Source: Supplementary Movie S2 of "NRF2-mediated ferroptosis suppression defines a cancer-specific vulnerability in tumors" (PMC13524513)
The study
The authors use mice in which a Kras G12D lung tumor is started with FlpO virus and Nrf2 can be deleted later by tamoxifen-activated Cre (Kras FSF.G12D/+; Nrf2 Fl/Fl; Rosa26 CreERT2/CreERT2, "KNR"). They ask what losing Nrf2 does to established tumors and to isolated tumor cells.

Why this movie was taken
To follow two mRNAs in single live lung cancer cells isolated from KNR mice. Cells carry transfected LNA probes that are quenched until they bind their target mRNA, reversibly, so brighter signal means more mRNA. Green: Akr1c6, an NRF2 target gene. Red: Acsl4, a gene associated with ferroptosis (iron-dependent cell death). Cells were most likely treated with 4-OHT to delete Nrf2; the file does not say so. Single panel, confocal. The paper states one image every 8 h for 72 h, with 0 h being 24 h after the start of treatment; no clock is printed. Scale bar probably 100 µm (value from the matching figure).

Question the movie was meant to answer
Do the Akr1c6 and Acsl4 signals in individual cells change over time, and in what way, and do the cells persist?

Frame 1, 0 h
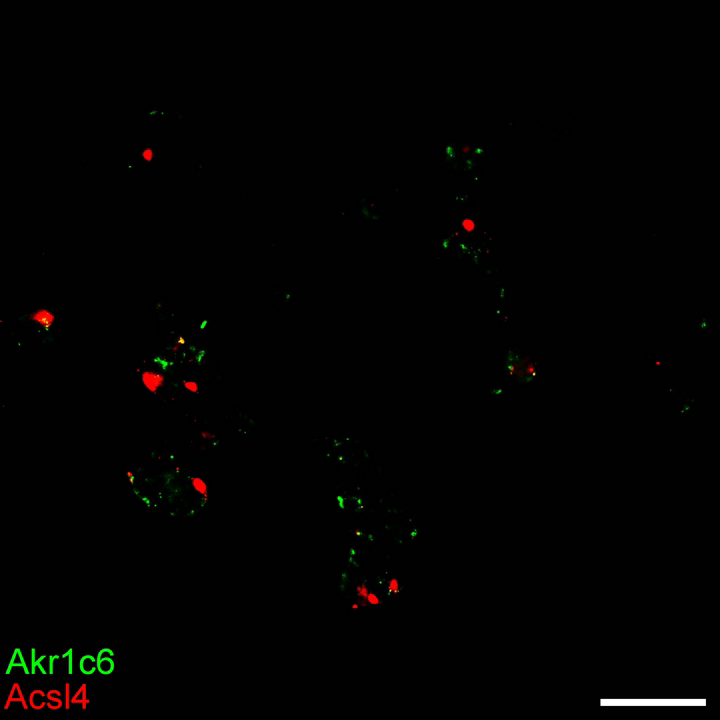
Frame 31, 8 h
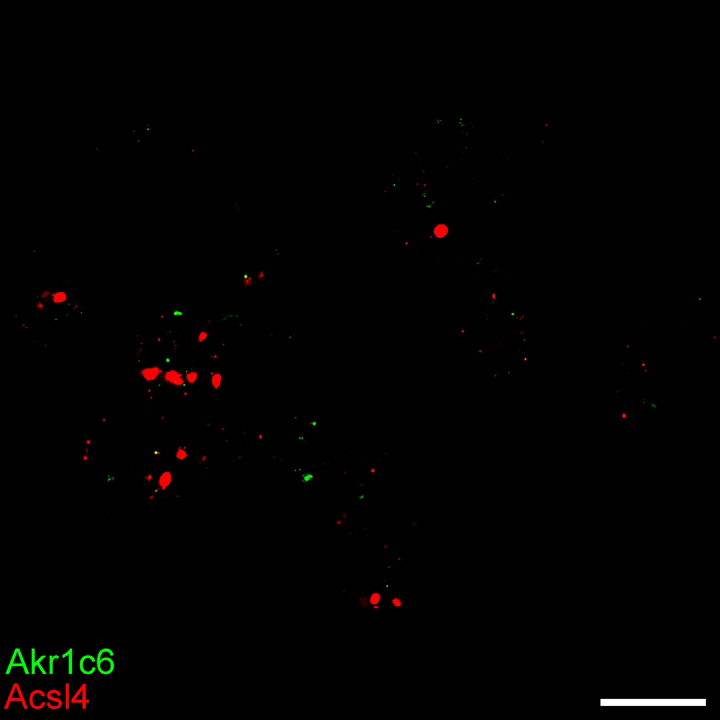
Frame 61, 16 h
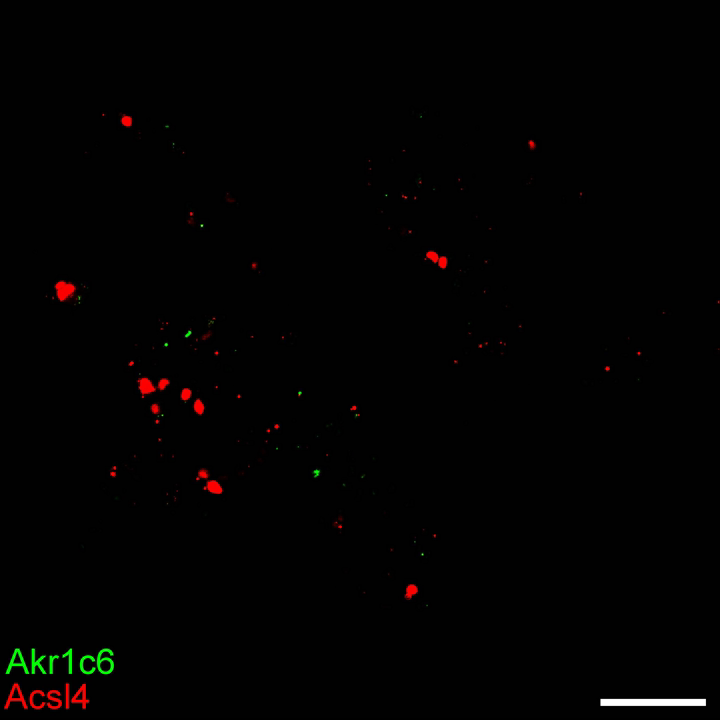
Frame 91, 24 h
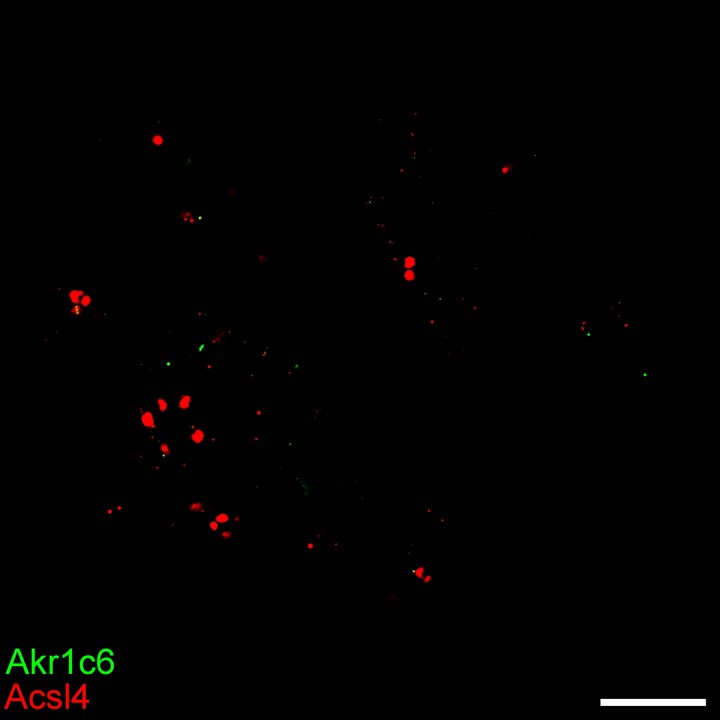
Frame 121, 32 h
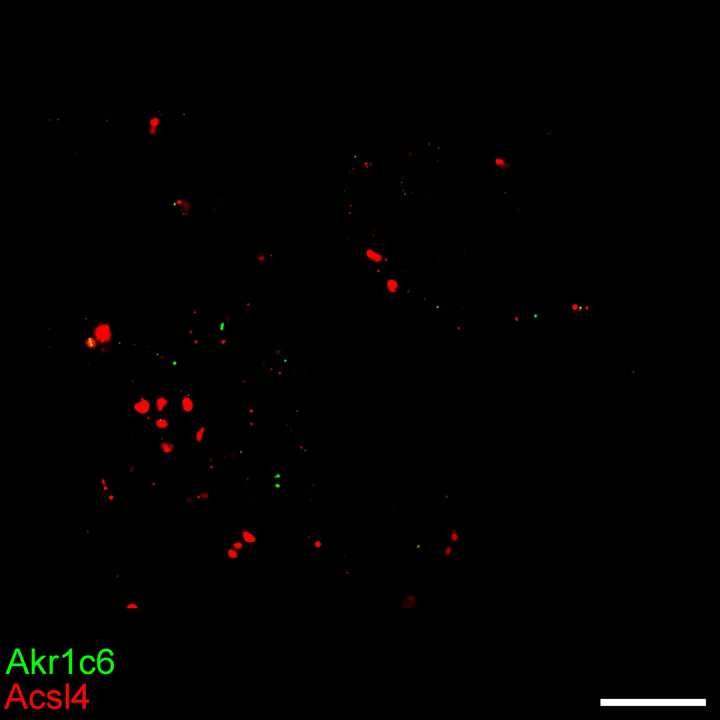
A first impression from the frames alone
Akr1c6 signal falls before Nrf2 mRNA is seen to fall. Seen: most Akr1c6 puncta disappear between 0 and 8 h, including the whole rim around the large rounded structure, and little is lost later. Recorded in the notes: in the sister movie Nrf2 signal holds at 8 h and drops only by 24 h. Established: a target gene normally declines after its activator is lost. Inference: either NRF2 protein activity fell before the Nrf2 probe reported it (the Nrf2 probe may bind transcript outside the deleted exon), or the early Akr1c6 loss comes from probe clearance, probe degradation or another treatment effect. The order matters because it sets how much of the drop can be called NRF2-dependent.

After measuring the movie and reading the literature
Akr1c6 falls early; order against Nrf2 unproven
In the one field filmed, the Akr1c6 signal loses about two thirds of its brightness in the first 8 hours, a decline the paper already reports, but whether it falls before Nrf2 cannot be settled because the two probes were filmed in different cells and the steady Nrf2 total hides losses in most areas balanced by a few bright blobs.

The test that would settle this, both probes in the same cells with vehicle and scrambled-probe controls, is not in the supplied material. What follows is about one field of cells for each probe.

Seen: Akr1c6 signal drops early. Its total is 0.33 of the start at 8 h and 0.18 at 24 h. It fell in 7 of 7 cell-group boxes and in 14 of 17 unselected tiles; 3 tiles rose. Threshold and bright outliers do not explain it, and Acsl4 in the same images neither fell nor blurred. The loss is in mid-size and larger bright structures; the smallest puncta stayed as numerous and lost about a quarter of their signal.

Seen: the Nrf2 total does hold at 8 h (1.07), whatever the threshold and even when bright pixels are clipped. Yet Nrf2 fell in 12 of 18 tiles. Five objects carry 68-76% of the signal, and no large blob at 0 h has a counterpart within 30 px at 8 h. Leaving out the top 10-15 objects gives 0.64-0.67. The tile intervals of the two probes overlap (0.15-0.64 and 0.42-2.50). One size class, 13-40 px, does differ clearly in favour of an earlier Akr1c6 fall. So an order is possible but not established.

Untested: the cause. Total raw brightness is not a plain mRNA readout: raw Ptgs2 falls about fifteen-fold by 40 h, although the paper's control-normalised Ptgs2 rises. Against a simple clearance story, small and mid-size Ptgs2 objects rise, Acsl4 is kept, and Nrf2 and Akr1c6 probes share one dye and quencher. I favour unmatched fields plus probe loading and packaging at about 55%; a real decline of both begun before filming, which starts 24 h into treatment, is the main rival.

One suggestion can be dropped: the Nrf2 probe was designed to exon 5, and knockout cells are defined by skipping exon 5.

The source paper already reports both declines: Nrf2 mainly after 8 h, and Akr1c6 'similar to Nrf2', stabilising at about 20 h. The passages read state no order. Its Fig. 6 curves could not be opened and might show one. Searches found no comparable time course.

Verdict: a real early Akr1c6 signal drop in one field, already in the paper; its order relative to Nrf2 cannot be told from these movies.

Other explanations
Percentages are judgements.
A. Real NRF2-dependent decline of both mRNAs begun before 0 h, with no informative order (about 22%). For: 0 h is 24 h after treatment; the paper calls the two declines similar, both stabilising at about 20 h; both are low by 24 h here. Against: no control movie; Nrf2 total at 8 h is 1.07.
B. Akr1c6 truly falls before Nrf2 mRNA (about 12%). For: 13-40 px class difference; Nrf2 total robust to threshold and clipping; the paper places the main Nrf2 drop after 8 h. Against: different cells, one field each, overlapping tile intervals, Nrf2 already falling in 12 of 18 tiles.
C. Nrf2 probe lies outside the deleted exon (below 2%). Contradicted by design: exon 5 was targeted and Nrf2 knockout cells are those whose reads skip exon 5. The target site can be read as LALIRD, which I recall as the NRF2 basic region; not aligned here.
D. 4-OHT effect independent of NRF2, cell spreading or loss, or a 647/488 focal offset (about 9%). For: cells move and spread between 0 and 8 h. Against: Acsl4 is kept, but with another dye and in other structures. Untestable without controls.
E. General defocus, spliced frames or codec noise: excluded as main cause.

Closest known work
Nearest: PMC13524513 (source; opened). Same probes and cells; reports both the Akr1c6 decline and the Nrf2 drop after 8 h. Left as new: only the proposed order, which is not established.
PMC9209437 (opened): same kind of LNA/quencher probe in stem cells, with a random-probe control and 14-day in-vitro stability; no Nrf2, no deletion.
PMC9037689 (opened): dsLNA biosensors with a random probe in NRF2-modulated cancer cells; the passages read measure miR-200c, Notch1 and Dll4, not target decay after deletion.
PMC3502855 (opened): review of intracellular beacon problems (bleaching, nuclease degradation, incomplete quenching, false positives), with LNA reducing some of them.
PMC2805611 (opened): mouse AKR1C enzymes and tissue expression; background only.
Two searches for NRF2-target decay after deletion or NRF2 withdrawal found no comparable time course in titles and abstracts.

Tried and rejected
Saturation as the cause of the Nrf2 hold: rejected, clipping at 100 leaves 1.02. Threshold choice: no effect on either probe. Outliers as the cause of the Akr1c6 drop: rejected; the same test lowered Nrf2 to 0.64. Defocus, codec noise and repeated frames: not the main cause. Probe outside the deleted exon: contradicted. Late rise at 64-72 h: background rises too, not used. Single-cell tracking: not possible, no outline channel and cells move over 8 h; tiles and boxes used instead. My first draft labelled the order an artefact; withdrawn, because no control shows that.

